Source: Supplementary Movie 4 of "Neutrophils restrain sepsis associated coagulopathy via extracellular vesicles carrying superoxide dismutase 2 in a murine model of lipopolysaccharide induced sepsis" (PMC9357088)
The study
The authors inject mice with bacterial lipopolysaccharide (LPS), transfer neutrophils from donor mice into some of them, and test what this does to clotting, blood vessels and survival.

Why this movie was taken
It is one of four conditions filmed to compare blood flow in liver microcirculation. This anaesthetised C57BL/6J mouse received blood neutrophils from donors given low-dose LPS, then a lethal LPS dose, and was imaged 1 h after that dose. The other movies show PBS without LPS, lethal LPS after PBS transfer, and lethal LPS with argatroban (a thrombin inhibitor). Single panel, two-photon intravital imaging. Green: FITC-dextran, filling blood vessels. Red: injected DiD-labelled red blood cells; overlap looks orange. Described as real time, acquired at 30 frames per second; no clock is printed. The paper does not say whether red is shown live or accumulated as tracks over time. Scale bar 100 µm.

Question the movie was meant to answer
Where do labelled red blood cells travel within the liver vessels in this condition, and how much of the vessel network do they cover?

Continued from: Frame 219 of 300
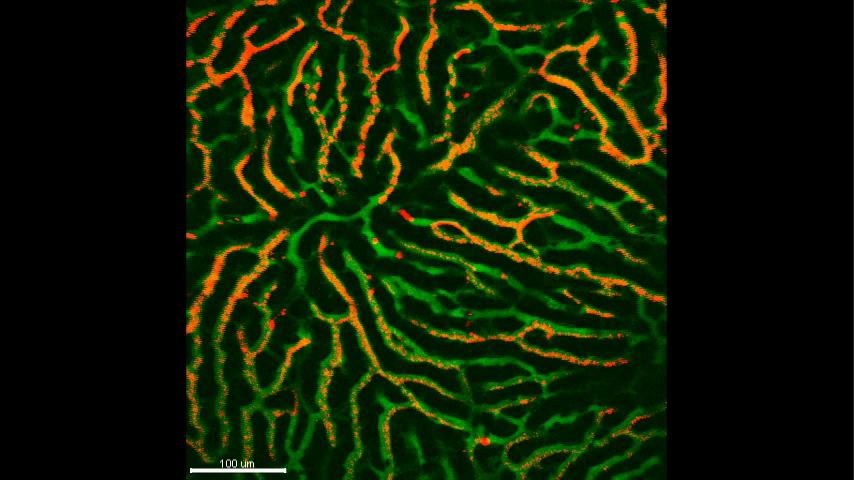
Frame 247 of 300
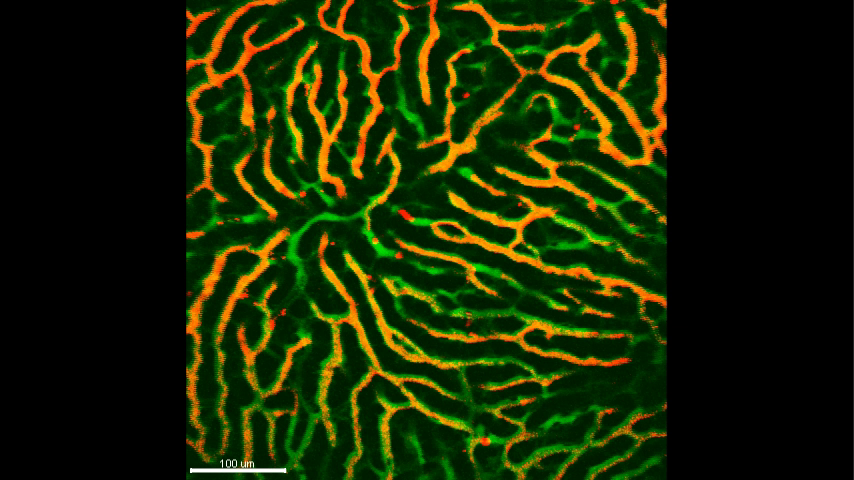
Red cells now prove to travel through most of the sinusoids in view, so perfusion of this lobular region is broad. Tracks cover roughly half of the dextran-filled area, and the map now includes nearly every moving cell shown up to about frame 100. The dashed DiD tracks in the upper-left pair have merged into continuous ones, so those dashes were sparse sampling rather than a distinct kind of traffic. The broad diagonal vessel's track now connects to the outer loop, and several right-hand and lower branches have filled in.

At the arch, a thin track now continues from the sinusoid above, past the fork, into the start of the short branch. It stops at the first of two retained spots, and the stretch beyond still holds only dextran. A short segment between the small loop and a large retained spot is likewise plasma-only. Partial obstruction at these spots could exclude red cells, but so could plasma skimming or simply rare entry, and dextran cannot show a clot.

The tracks themselves carry no direction; it is the outward one-frame steps in the live part that make a portal-type inlet more likely than a central vein.

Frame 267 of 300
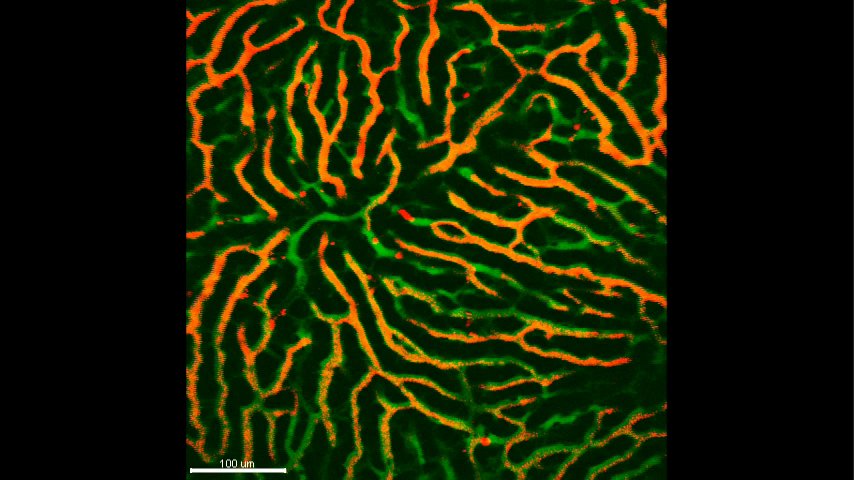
The coverage map does not change over this interval. The same sinusoids carry filled DiD tracks, the same short segments hold only dextran, and the retained spots stay compact, so no new red cell passage is shown. The dextran dims evenly by about 15% in tracked and untracked vessels alike while the DiD signal is unchanged, which is a display fade and not plasma leaving. Because this is a held summary image, its stillness means neither that flow has stopped nor that red cells have reached every branch they can enter.

The pattern still shows broad perfusion on all sides of this lobular region, with the gaps confined mainly to the arch, the outer part of the short branch below its fork, and scattered short connecting segments. Skimming, rare entry by labelled cells or partial obstruction all remain possible at these gaps. The map alone cannot separate them, or show whether fibrin is present.

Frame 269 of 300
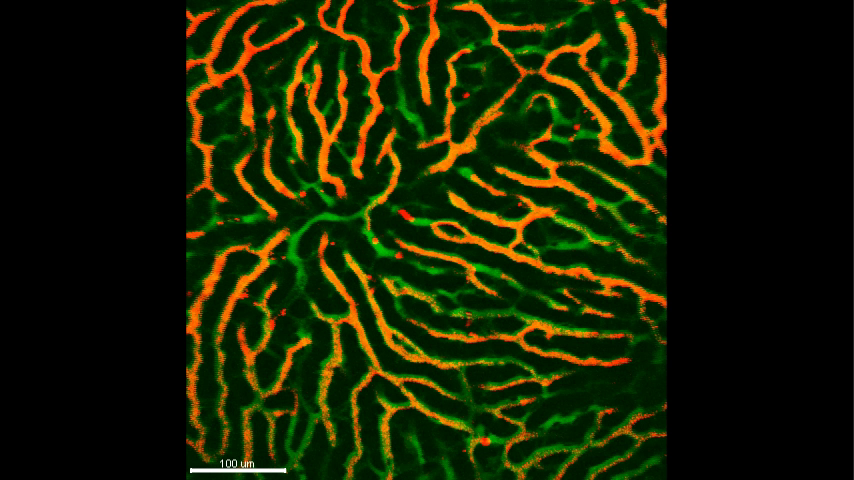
The system shows no new behaviour here: the accumulated DiD tracks, the dextran-only segments and the compact retained spots are the same as in the previous frame. No labelled red cell is seen entering another sinusoid, and because this is still the held summary map, that says nothing about whether blood kept flowing.

The map still supports broad red cell perfusion around this lobular region 1 h after lethal LPS, with much of the arch and some short connecting segments lacking tracks. A filled track shows that labelled cells used that path during the accumulation window, not that flow there was steady or normal in volume. Likewise, a gap does not establish a clot.

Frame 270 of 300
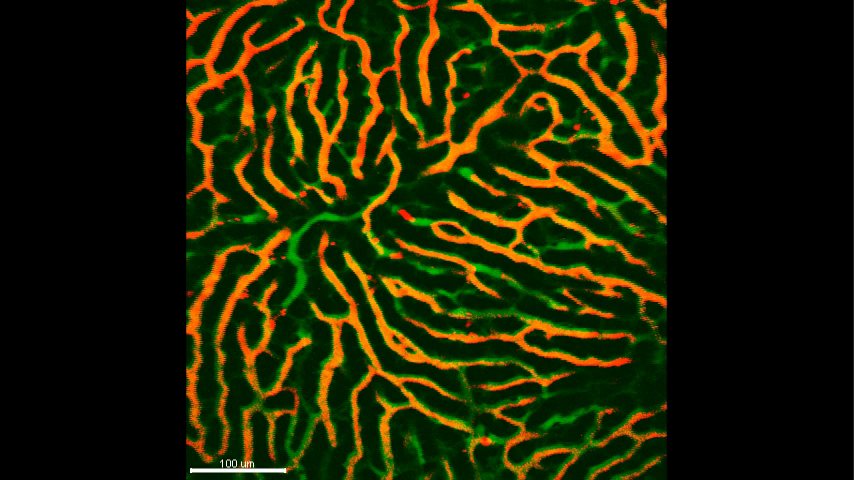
Red cells prove able to enter several sinusoids that had held only plasma in the summary map. So many new paths cannot fill in 33 ms, so this is another step to a longer accumulation rather than a surge in flow; it now includes every moving cell shown live, and tracks cover about 60% of the dextran-filled area. The hooked sinusoid beside the broad diagonal vessel now carries a DiD track, as do the branch above centre, which joins its neighbour, a long right-hand branch and several lower-right ones. Those gaps mostly reflected how rarely labelled cells passed.

In the short branch below the arch's fork, the track now runs past the first retained spot and ends close to the second. The first, at least, leaves room to pass.

The arch still lacks a track, though its lower limb now holds bright dextran along its full length. That limb filled late in the live sequence, after the period summed in the previous map, so this is its opening entering the average. The segment between the small loop and its large retained spot also remains plasma-only. Skimming or local obstruction could explain these; neither shows a clot.

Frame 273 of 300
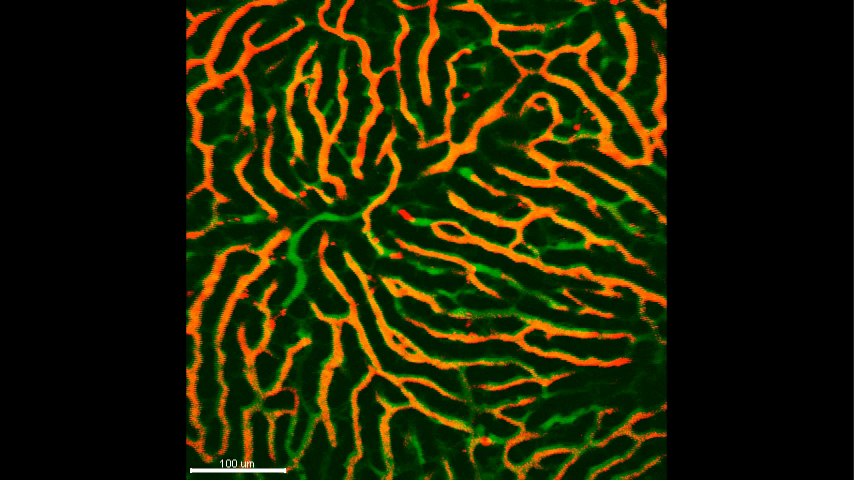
No further red cell passage is shown over this interval: the accumulated DiD tracks, the dextran-only segments and the compact retained spots stay the same. This is the longer summary map being held, so it says nothing about flow continuing or stopping.

The map does show where red cells and plasma part ways. The sinusoid above centre carries a track past its junction with the arch and on into the short branch, while the arch itself holds bright dextran and no track. Red cells at a fork favour the faster branch, and when the flows differ enough the slower one can receive plasma alone, as modelled for small arteriolar bifurcations (PMC4552763). The arch is probably such a slow side path, though partial obstruction farther along it would look similar. The missing track agrees with the live part, in which labelled cells reached the fork but none was seen in the arch's crown. Unlabelled cells did pass through its lower limb late in that part, so blood cells are not excluded from the whole path.

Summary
Liver sinusoids form a branching network in which red cells and plasma share many alternative paths. In the live part (frames 1–191), DiD-labelled red cells streamed through separate sectors, typically 50–60 µm per shown frame. One-frame steps of about 35–90 µm ran outward from the middle about four times as often as inward (180 against 46, chance about 55 each), so the middle is probably a portal-type inlet.

Beside this fast flow, single sinusoids stopped and restarted. One right of centre stood nearly still and released within two frames (frame 73). One upper-left sinusoid slowed when a labelled cell lodged in it, and flowed again about 20 frames later with the cell still held. The arch's lower limb filled with plasma at frames 124–142 and then carried unlabelled cells. About a dozen labelled spots stayed fixed without visible build-up.

From frame 192 the movie shows accumulated tracks, growing in steps at 219, 247 and 270. All windows start with the movie and end near live frames 11, 32, 100 and at or after 191. They hold far more passages than the shown frames, so the live part probably skips about nine of every ten recorded frames, and its seconds and speeds are not true ones.

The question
Labelled red cells travelled through most visible sinusoids, on every side of the radial network. Tracks cover about 15, 33, 53 and 62% of the dextran-filled area in the four maps. The main gaps are the arch with its lower limb, and scattered short segments that still contain dextran. Earlier gaps filled as accumulation lengthened, so a missing track can mean rare passage.

Measured the same way, the last map covers about 65% in the PBS movie, 28–34% in the lethal LPS movie and 53–55% with argatroban. Exact values depend on how the vessel area is drawn, but the order did not change. Perfusion here is therefore near the PBS movie and well above lethal LPS alone. This is one field per condition, tracks do not give flow volume, and without fibrin labelling the movie cannot exclude clots or show how neutrophil transfer acts.

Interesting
1. Red cells and plasma separate at the arch: a neighbouring path at the fork is tracked, while the arch holds only dextran and no labelled cell was seen in its crown. Plasma skimming or partial obstruction could do this. The difference in labelled traffic is clear; the cause is uncertain. Line scans of all red cells at the fork, with a fibrin label, would test it.

2. Sinusoids stall and reopen abruptly while their neighbours keep flowing (frames 10–73 and 101–107 right of centre, 92–112 in the upper left, 124–150 at the arch). Leukocytes briefly plugging the lumen, or shifting pressure between branches, could cause this. The stalls are well supported; the mechanism is a guess. Labelling neutrophils and platelets during fast imaging would test whether a cell sits at each plug and leaves at release.

3. Labelled material stays fixed beside moving blood. This may be adhesion, small thrombi or capture by Kupffer cells. The PBS movie also has many fixed spots, so they are not in themselves a sign of clotting. Kupffer cell, platelet and fibrin labels, followed by Kupffer cell depletion, would distinguish the causes.

